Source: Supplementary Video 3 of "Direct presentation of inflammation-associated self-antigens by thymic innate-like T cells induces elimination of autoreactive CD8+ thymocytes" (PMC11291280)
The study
The authors ask how developing mouse CD8 T cells in the thymus are affected by self-antigens made by other T cells, using GFP as a model antigen. Jedi thymocytes carry a T cell receptor specific for a GFP peptide on the MHC molecule H2-Kd. iNKT cells, an innate-like T cell type, come from thymi of IL-4-GFP reporter mice and make GFP.

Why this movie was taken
It is one example from live confocal imaging of reaggregate thymus organ cultures, built from fetal thymus cells plus sorted Jedi CD4+CD8+ double-positive (DP) thymocytes and GFP+ iNKT cells, assembled for 16-20 h before imaging. Jedi DP cells carry CellTrace Violet (described as green, looks cyan here) and the calcium sensor Cal-520 AM (yellow to orange, brighter when calcium rises). iNKT cells carry CellTrace Yellow (purple). Single panel; arrows in the first frame label one cell of each type. Clock (hh:mm:ss) at bottom right, 00:00:00 to 01:16:00; acquisition 1 frame per min. No scale bar.

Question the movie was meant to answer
How do the labelled Jedi DP cell and iNKT cell move relative to each other, and does the calcium signal in the Jedi cell change over time?

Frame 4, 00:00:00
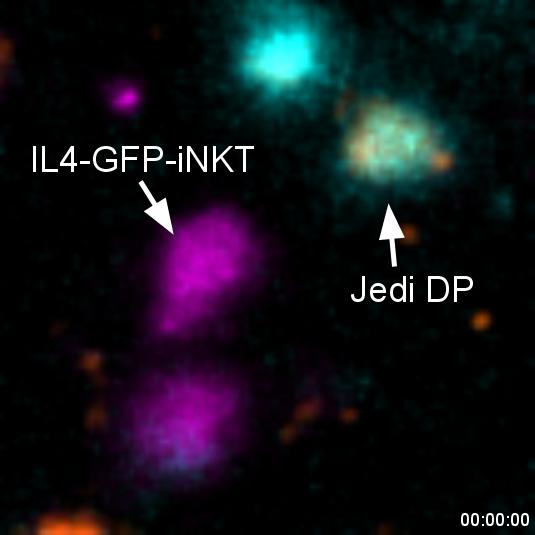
This reaggregate rebuilds a small piece of thymus in which developing T cells crawl through stroma and test their receptors on self-peptide-MHC. The Jedi DP thymocyte is at the stage where that test decides survival, lineage or deletion, and its receptor recognises a GFP peptide on H2-Kd. The iNKT cell makes GFP from its IL-4 reporter, so it could display the peptide itself or pass GFP to other presenting cells. In T cells generally, receptor engagement activates PLCγ1, and IP3 then empties the ER calcium store and opens Orai channels. Cal-520 would report that rise within seconds to minutes, and in other thymic studies sustained calcium slows thymocyte crawling.

At the start the two labelled cells are apart, with a clear gap between them. The Jedi cell is compact and already carries some Cal-520 signal mixed with its CellTrace Violet. One frame cannot say whether this is resting calcium or an earlier response, so it serves as the baseline. The iNKT cell is teardrop-shaped, with a broad end nearer the Jedi cell and a tapered tail, probably a crawling cell's front and uropod, though its direction is unproven. A second CellTrace Yellow-positive cell lies behind that tail. GFP itself is not displayed, so antigen has to be inferred from cell identity.

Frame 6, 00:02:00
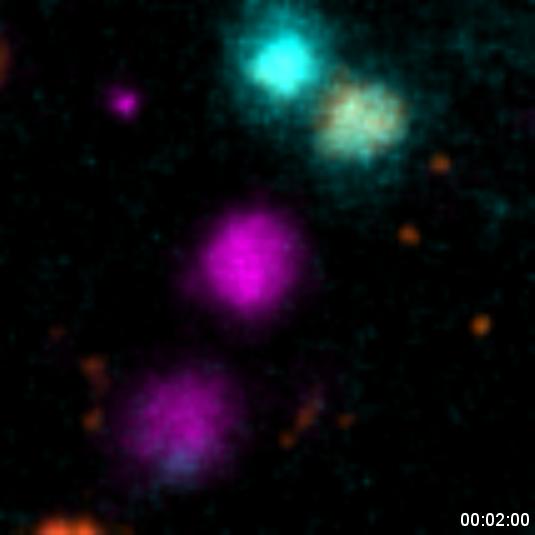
Both labelled cells are crawling, and the gap between them narrows without closing. The iNKT cell advances about half a cell length toward the Jedi cell's side. It first widens ahead while its tail is still anchored, then pulls the tail in and rounds up by 2 min. This supports the earlier front-and-uropod reading, with actin-driven protrusion followed by probable myosin II contraction at the rear. Its stronger CellTrace Yellow signal probably comes from rounding or moving into focus, since the dye is not an activity reporter.

The Jedi cell moves a similar distance, mostly toward a brightly CellTrace Violet-labelled neighbour that it now nearly touches. The second CellTrace Yellow-positive cell stays put, so this is not tissue drift. Two steps cannot separate attraction from random search.

Cal-520 shows no sustained rise in the Jedi cell, as expected if it has not met antigen on this iNKT cell. The bright speck beside it stayed behind, so it was not part of the Jedi cell's calcium signal.

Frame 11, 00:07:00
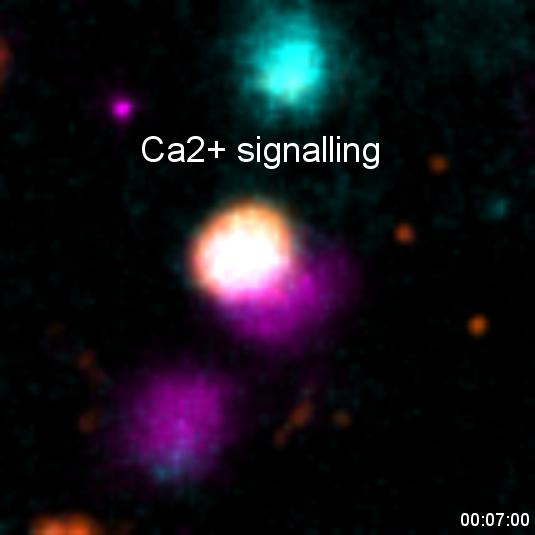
The Jedi thymocyte meets the iNKT cell, and its calcium rises steeply within about two minutes of first touch. It leaves its CellTrace Violet-bright neighbour, narrows and reaches the iNKT cell with a tapered tip at 5 min, doing most of the travelling. By 6 min the two cells overlap broadly, though one may lie above the other. By 7 min the Jedi cell is round and intensely bright, while the iNKT cell is reshaped against its flank. Cal-520 also brightens at the edge away from the iNKT cell, so overlapping dyes cannot explain the rise.

The short delay fits TCR recognition of GFP peptide on H2-Kd, probably leading to store release and Orai entry, with rounding as an early stop response. Close approach to the neighbour produced no such rise, which argues against touch alone. Antigen specificity remains inferred, and an unlabelled presenting cell could contribute.

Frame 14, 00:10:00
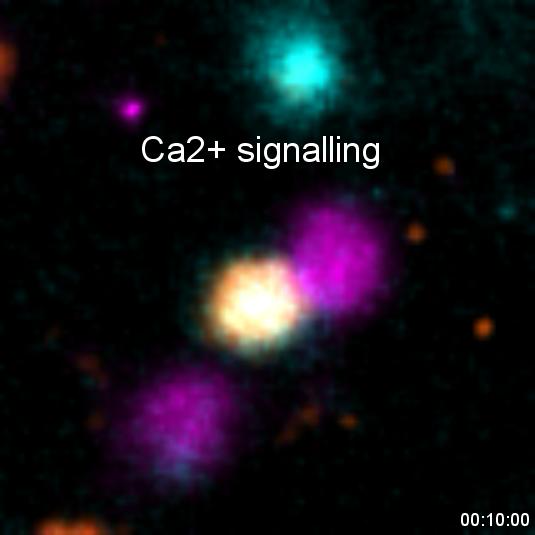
The Jedi thymocyte keeps its calcium raised while it stays attached to the iNKT cell, so the first encounter has become a contact lasting several minutes. Cal-520 eases from its 7 min peak, most clearly by 9 min when the rim looks less calcium-rich, then partly recovers at 10 min. That fits an initial store-release peak followed by a plateau fed by Orai entry, though one dip cannot establish oscillation, and saturation in the cell's centre hides its true amplitude.

The contact is not static. The two cells swing around each other, the iNKT cell rounding up on one flank while the Jedi cell shifts about half a cell diameter toward the second CellTrace Yellow-positive cell, without clearly touching it. My earlier "stop response" was too strong: the Jedi cell rounds but is not arrested. Their broad overlap shrinks to a narrower junction, perhaps a mobile synapse (kinapse), early detachment, or simply the pair turning side-on.

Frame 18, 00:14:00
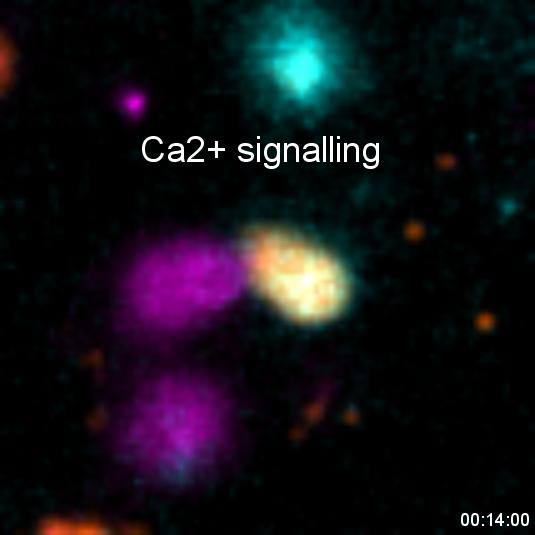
The Jedi thymocyte and iNKT cell stay engaged while both remain motile, swapping sides within about two minutes. They overlap almost completely at 11 min, then the iNKT cell emerges on the opposite flank, doing most of the travelling, probably by crawling over or under its partner. The renewed overlap argues against my earlier suggestion of early detachment and favours a mobile, kinapse-like contact, though pair rotation could also contribute.

Calcium remains raised throughout. Mixed dyes obscure its level at 11-12 min, but at 13 min the Jedi cell is round and still intensely Cal-520-bright beside the iNKT cell, consistent with continuing Orai entry. By 14 min it has elongated, with a narrow end at the iNKT cell and its broad end pointing away, as if repolarising to leave on a trailing uropod. Cal-520 is at least as strong against CellTrace Violet as at 13 min, so the narrowing contact has not yet brought calcium down, although saturation at 13 min hides the true level there.

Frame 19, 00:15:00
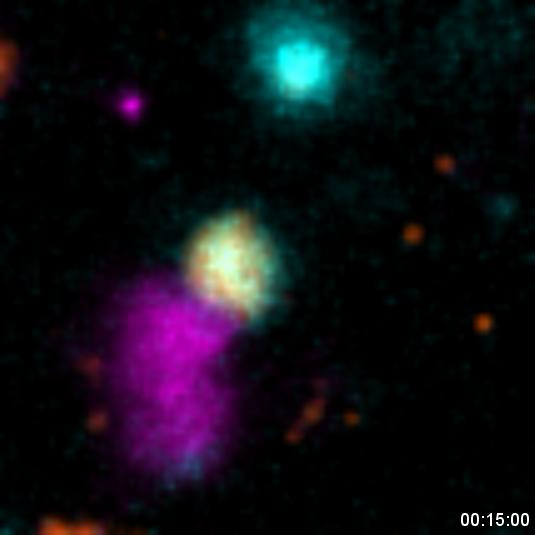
The Jedi thymocyte re-engages the iNKT cell instead of leaving. Within a minute it shifts more than half a cell diameter back toward its partner, rounds up, and turns the narrow point of contact into a broad, flattened junction. This corrects my reading at 14 min that it was repolarising to depart; the elongation was probably one step in crawling around a partner to which it stayed adhered, perhaps through LFA-1 and ICAM-1.

The iNKT cell moves too, sliding toward the second CellTrace Yellow-positive cell until their outlines merge, so the Jedi cell follows a moving target.

Calcium remains above baseline but seems to ease, with Cal-520 weaker relative to CellTrace Violet. Because the cell is now rounder, thinning is a poor explanation, and because the junction has widened, calcium does not simply track visible contact area. Signalling may lag behind contact or fluctuate as the synapse re-forms, though one minute's dip could also reflect a focus change.

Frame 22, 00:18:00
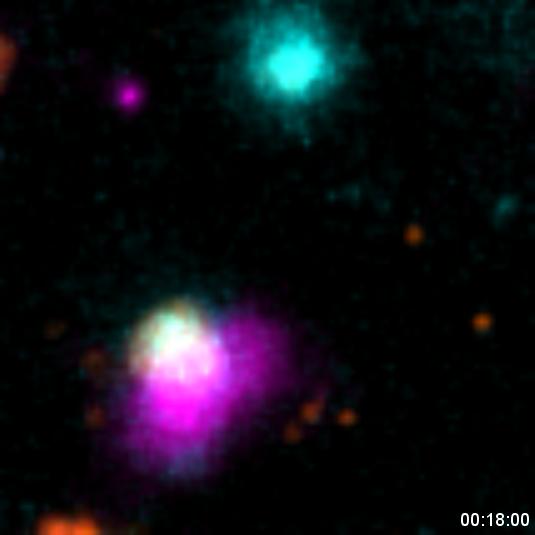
The Jedi thymocyte stays tethered to its CellTrace Yellow-positive partner while stretching and rounding. At 16 min it elongates away, anchored by a narrow end as at 14 min; by 17 min it has rounded up again. By 18 min it has moved nearly a cell diameter back to overlap the CellTrace Yellow-positive pair. Repeated pulling without release fits an adhesive, mobile kinapse better than departure or arrest.

Calcium probably fluctuates: Cal-520 partly recovers against CellTrace Violet at 16 min, then weakens at 17 min while contact is narrow. At 18 min its free rim still shows Cal-520 signal, so calcium probably remains raised, but overlapping dyes hide whether broader contact triggered a new rise.

The two CellTrace Yellow-positive cells first pack together, then one emerges on the Jedi cell's other flank. Their merger makes the original iNKT cell untraceable with confidence, so the Jedi cell may now be touching both, either potentially an antigen source.

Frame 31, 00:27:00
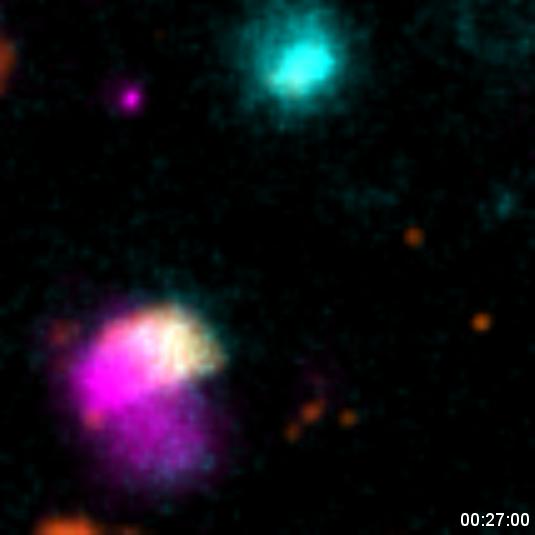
The Jedi thymocyte continues signalling about 20 minutes after first touch, while its contact with a mobile CellTrace Yellow-positive cell keeps being remade. By 21 min it has rounded over the pair, and strong Cal-520 signal along its free rim, where dye overlap is minimal, supports a renewed calcium rise. By 23 min it and the mobile cell have swapped flanks. Their junction then narrows at 24-25 min and becomes broadly overlapping again by 27 min.

The other CellTrace Yellow-positive cell stays almost stationary, so this is not simply whole-cluster rotation. The mobile cell is therefore probably the original iNKT cell, making its identity less hopeless than I suggested at 18 min.

Calcium fluctuates without visibly returning to baseline: Cal-520 strengthens against CellTrace Violet at 24 min, dims at 25 min and is strong again in the exposed rim at 27 min. Repeated TCR engagement probably sustains Orai entry as the synapse re-forms, although focus changes could exaggerate the swings and the stationary cell may also present antigen.

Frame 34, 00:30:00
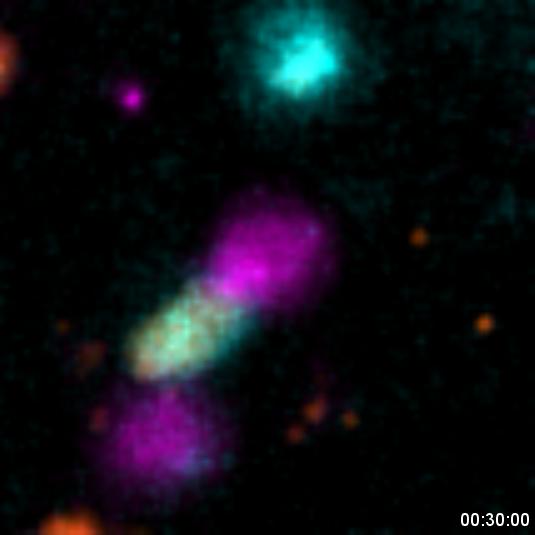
The iNKT cell crawls across the Jedi thymocyte and pulls away from the cluster, while the thymocyte's calcium peaks and then falls sharply. At 28 min the iNKT cell overlaps its partner and extends a protrusion beyond it. It emerges elongated on the opposite flank at 29 min and rounds up by 30 min, after travelling about two cell diameters.

At 29 min the Jedi cell is round and intensely Cal-520-bright, with little dye overlap, so the high calcium is real. It probably reflects TCR signalling renewed as the iNKT cell swept across it. By 30 min the Jedi cell has stretched after its partner, and Cal-520 against CellTrace Violet has dropped to about the level it had before first touch. Thinning or defocus would dim both dyes, so this strengthens the case for true calcium fluctuations, and it is the clearest return to the starting level so far.

The junction was already narrow at 29 min, so calcium may lag behind the loss of contact. The stationary CellTrace Yellow-positive cell still abuts the thymocyte's other end, but evidently does not hold calcium up. The Jedi cell remains tethered and seems to follow its partner.

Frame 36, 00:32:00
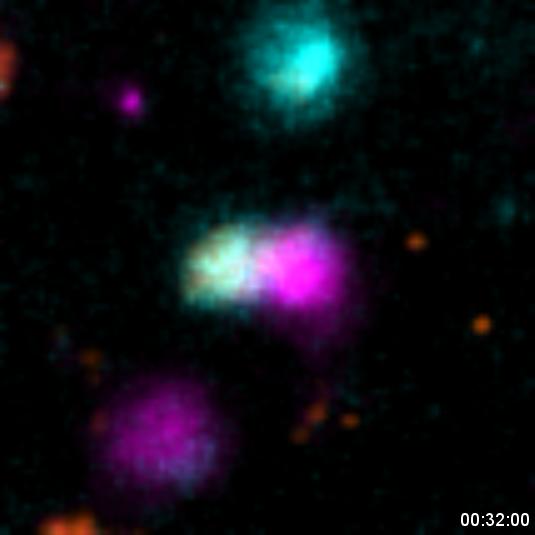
The Jedi thymocyte lets go of the stationary CellTrace Yellow-positive cell and keeps hold of the iNKT cell, following it for about one cell diameter in two minutes. By 31 min a clear gap has opened behind the thymocyte, while a thin neck still bridges it to its partner. By 32 min it has shortened and turned that link into a broad side-on junction, probably by actomyosin contraction pulling against adhesion. The iNKT cell also shifts back and becomes compact, leaving a dim skirt of cell body, so both cells help remake the contact.

Calcium does not recover as the contact is remade. Along the thymocyte's free side, Cal-520 against CellTrace Violet stays at about its level before first touch at both 31 and 32 min. Neither the thin neck nor the first minute of broad contact restarts signalling, so adhesion can persist while calcium is low. The fall came before release of the stationary cell, so losing that cell did not cause it. TCR engagement may have paused during the move, or a new rise may simply need another minute or two, as it did after first touch.

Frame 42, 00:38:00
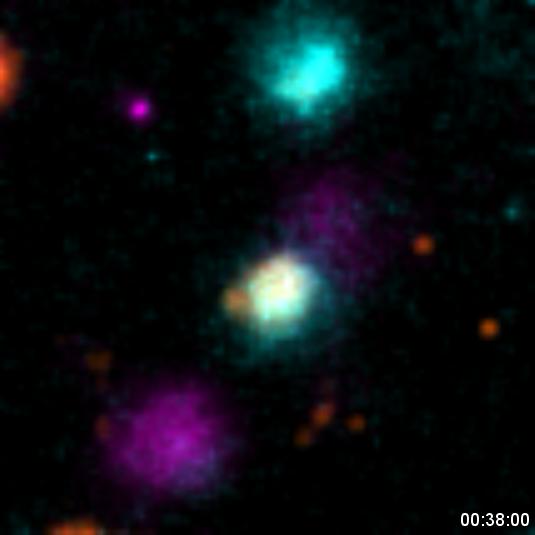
The Jedi thymocyte raises its calcium again while touching, of the labelled cells, only the iNKT cell. The two cells overlap almost completely by 33 min, and mixed dyes hide the calcium level until the iNKT cell withdraws at 37-38 min. The thymocyte is then round, with Cal-520 clearly stronger against CellTrace Violet than at 32 min. The other CellTrace Yellow-positive cell stays a full gap away, so it is not needed for renewed signalling. TCR re-engagement with GFP peptide on the iNKT cell is the likeliest cause.

The iNKT cell does most of the late moving: it sends out a tapered protrusion at 35 min, retracts it by 36 min, then slides off the opposite flank from the side it held at 34 min. Its faint, spread CellTrace Yellow signal probably means it is leaving the focal plane, still touching or nearly so. The thymocyte barely shifts after 36 min and has not yet followed. The Cal-520-positive speck on its flank lacks CellTrace Violet, so it is probably debris or a shed bleb rather than a local calcium signal.

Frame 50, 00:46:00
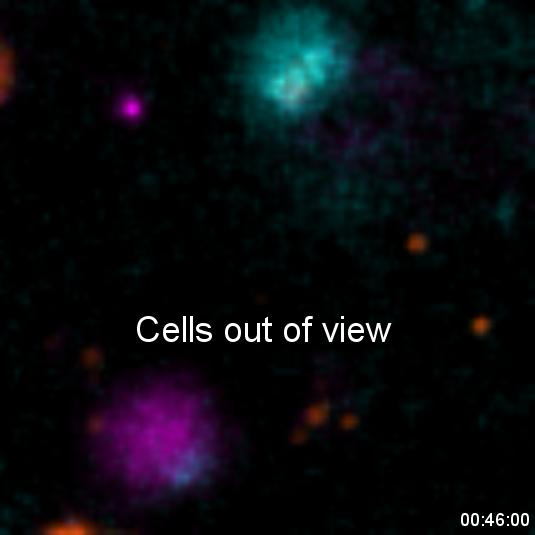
The Jedi thymocyte and its iNKT partner leave the imaged plane one after the other, and the thymocyte probably follows. The iNKT cell moves first, its faint CellTrace Yellow signal shifting by 39 min to beside the CellTrace Violet-bright neighbour. The thymocyte blurs in the same minute, and by 40 min only a CellTrace Violet haze remains, displaced the same way and lingering next to the iNKT haze through 46 min. The stationary CellTrace Yellow-positive cell and scattered specks stay in focus, so the pair probably crawled in depth. Following would fit a persisting tether, but contact can no longer be seen.

The loss of Cal-520 is not evidence of falling calcium, because CellTrace Violet fades with it. At 39 min Cal-520 in the dim cell is no stronger against CellTrace Violet than before first touch, but a cell this blurred cannot give a reliable level; afterward calcium is unreadable.

The neighbour shows no clear calcium rise beside the iNKT haze. Its pale patch at 46 min appears as its CellTrace Violet dims, and they may lie at different depths.

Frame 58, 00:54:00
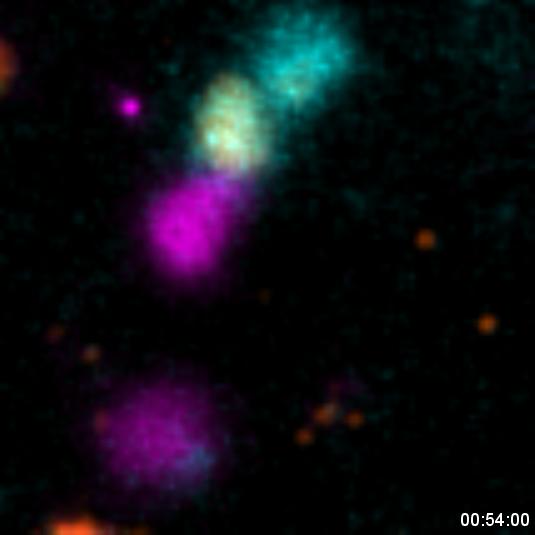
The Jedi thymocyte and iNKT cell probably return to the imaged plane still paired, about 46-47 minutes after first touch, with the thymocyte's calcium raised but soon falling. The iNKT cell emerges first, as a CellTrace Yellow haze around the CellTrace Violet-bright neighbour at 49 min and clearly on its far flank at 50 min. A Cal-520-positive thymocyte appears between them at 51 min and overlies the iNKT cell by 52 min, as the displaced CellTrace Violet haze fades. Resuming as a pair supports the persisting tether I inferred, though identity across the gap rests on faint haze.

By 54 min the iNKT cell has crawled more than a cell diameter away from the neighbour, tapering back toward the thymocyte, which follows by about two-thirds of a diameter. The thymocyte probably holds its uropod. Cal-520 against CellTrace Violet is clearly above its level before first touch at 52 min, despite some dye overlap. With overlap gone at 54 min it is only slightly above that level. TCR signalling was therefore probably active at or just before their return and is waning although the cells still touch.

The neighbour, apparently touched by the iNKT cell at 50-51 min, shows only weak, patchy Cal-520. Depth separation or poor dye loading could explain that, so it is only a tentative control.

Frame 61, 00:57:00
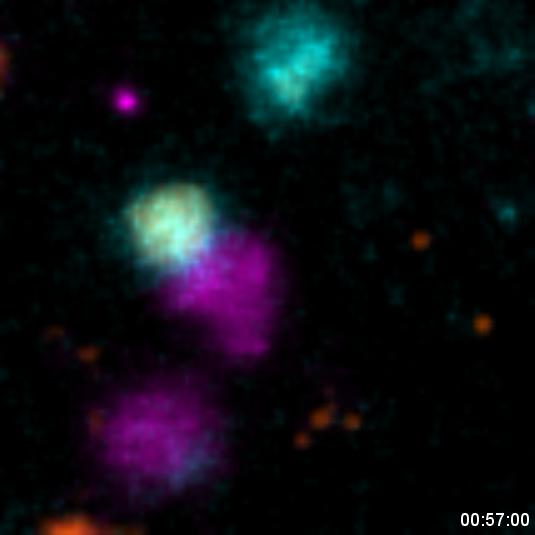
The Jedi thymocyte leaves its CellTrace Violet-bright neighbour and crawls after the iNKT cell, reaching by 57 min almost the spot its partner held at 54 min. It covers more than one cell diameter, mostly in the first two minutes, and overlaps the iNKT cell broadly at 56 min. A dim tail, probably its uropod, then points back toward the neighbour, so its leading edge faces the iNKT cell. This looks more like active pursuit than passive towing, although adhesion may also pull it along. It retracts the tail and rounds up by 57 min, while the iNKT cell slides aside and stretches away, leaving a broad, flattened junction.

This renewed contact leaves calcium low. In the exposed thymocyte at 57 min, Cal-520 against CellTrace Violet is back to about its level before first touch, though dye overlap hides the course between. The neighbour and the stationary CellTrace Yellow-positive cell are both clearly separate, so the thymocyte presses broadly on the same iNKT cell without a visible response. Fewer available peptide-MHC complexes, TCRs internalised by the earlier signalling, or some other desensitisation could explain that; the movie cannot choose among them.

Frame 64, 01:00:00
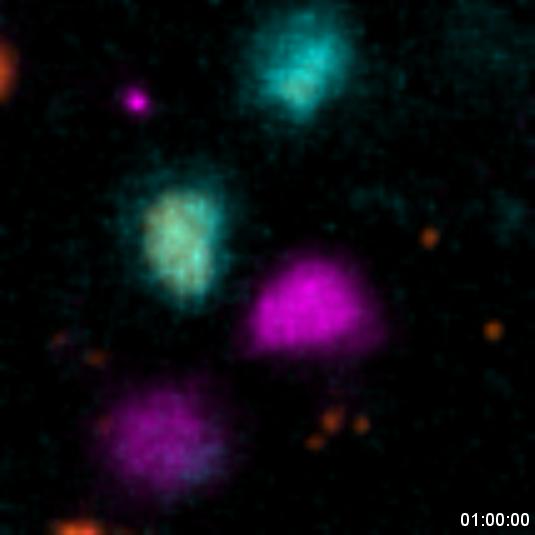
The iNKT cell breaks away from the Jedi thymocyte, opening the first clear gap since first touch while both cells are in focus. The broad junction narrows by 58 min, is barely touching at 59 min and is gone by 60 min. The iNKT cell does nearly all the moving: it pulls in its stretched body, becomes compact and travels most of a cell diameter, probably as actomyosin contraction overcomes weakening adhesion. The thymocyte stays almost in place and elongates, its narrow end not aimed directly at its partner. It is therefore not following yet, which makes the pursuit at 55-57 min look intermittent. A thin tether outside the plane remains possible.

Calcium was already at about its level before first touch and stays there or slightly below as the cells part. Cal-520 and CellTrace Violet dim together at 60 min, so part of the dimming is probably defocus. The calcium fall thus came before the separation rather than after it. That order fits adhesion loosening once TCR signalling has waned, though here the iNKT cell does the leaving, so its own motility may be enough to break the contact.

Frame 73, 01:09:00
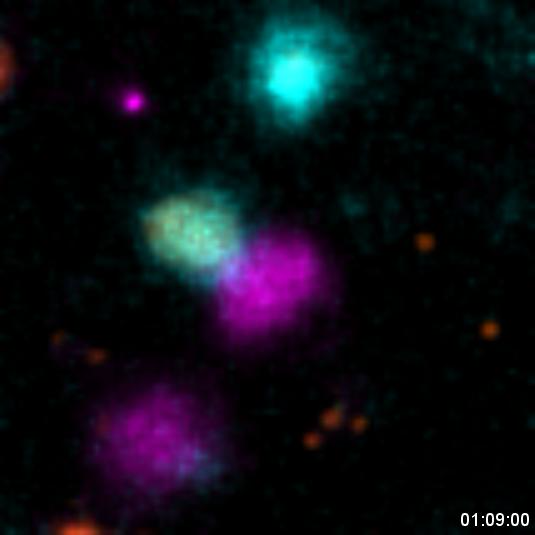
The Jedi thymocyte and iNKT cell separate only briefly, then rejoin, while the thymocyte's calcium stays near its level before first touch. The thymocyte stays nearly in place and rounds up by 61-63 min, while the iNKT cell shifts back by about half a cell diameter, changing shape as it comes. Its edge nearly meets the thymocyte at 62 and 64 min, so the gap is not continuous. At 66 min the thymocyte elongates, one end toward its partner; the cells meet by 67 min and overlap at a small junction by 69 min. Both therefore seem to contribute to reattachment, the iNKT cell supplying most of the displacement.

Cal-520 against CellTrace Violet varies little from 61 to 69 min and stays at or slightly below the level seen before first touch. Rejoining brings no calcium rise, whereas the first touch brought a steep one within about two minutes. Touch and calcium are therefore uncoupled here: the cells still find and hold each other, but the thymocyte no longer responds visibly. Desensitised or depleted surface TCR, too little peptide-MHC at a small junction, or contact that is only adhesive could each account for this.

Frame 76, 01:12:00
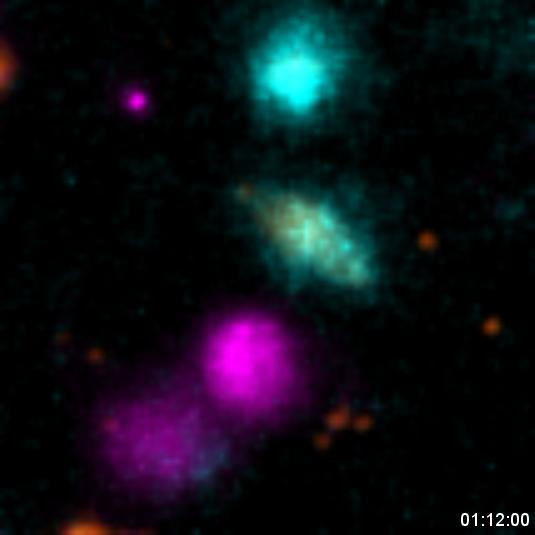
The Jedi thymocyte and iNKT cell separate again, and this time both crawl off in different directions. Their junction first broadens at 70 min. By 71 min the iNKT cell has stretched toward the stationary CellTrace Yellow-positive cell, joined to the thymocyte only by a narrow end. By 72 min it has retracted that end and rounded up beside the stationary cell. The thymocyte meanwhile elongates and travels about one cell diameter in a minute, its tapered rear, probably a uropod, pointing back to where it had been. It moves roughly across its partner's path, so this looks like independent crawling rather than pursuit or towing.

Cal-520 against CellTrace Violet is about at its level before first touch at 70 min and a little below it at 71-72 min, so neither the broader junction nor its loss produces a visible calcium rise. Brisk crawling with low calcium fits a thymocyte free of any calcium-driven stop signal. Calcium was similarly low while the cell lingered in place at 57-69 min, however, so low calcium may permit departure without triggering it.

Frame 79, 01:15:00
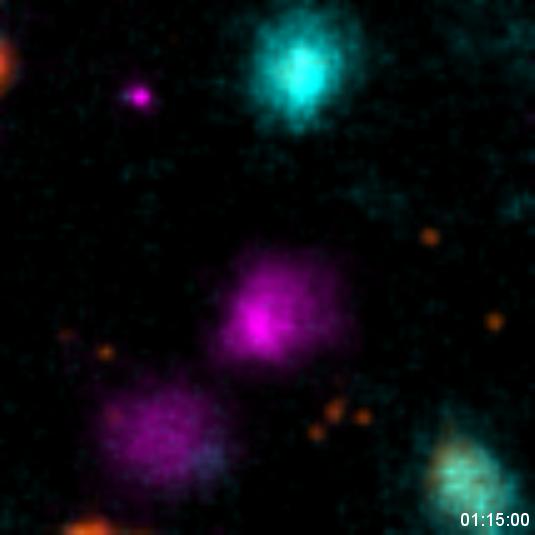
The Jedi thymocyte abandons its partner and crawls off persistently, covering about three cell diameters in three minutes, mostly in the first two. It passes the iNKT cell at 73 min across a visible gap without turning toward it. A narrow tip keeps trailing behind, supporting the uropod reading. If the cell is about 7 µm wide, it averages roughly 7-8 µm/min, in line with the 6-8 µm/min reported for thymocytes before positive selection [PMC4528182]. The iNKT cell does not follow; it eases off the stationary CellTrace Yellow-positive cell and spreads.

Cal-520 stays roughly level against CellTrace Violet from 72 to 75 min, a little below its value before first touch. Calcium had therefore already settled before this run began and does not fall measurably with it, so the speeding up cannot be timed to a drop in calcium. Loss of adhesion to the iNKT cell is at least as likely a cause. The Cal-520-rich rear edge could be a local signal, trapped dye, or a lag between channels in a moving cell.

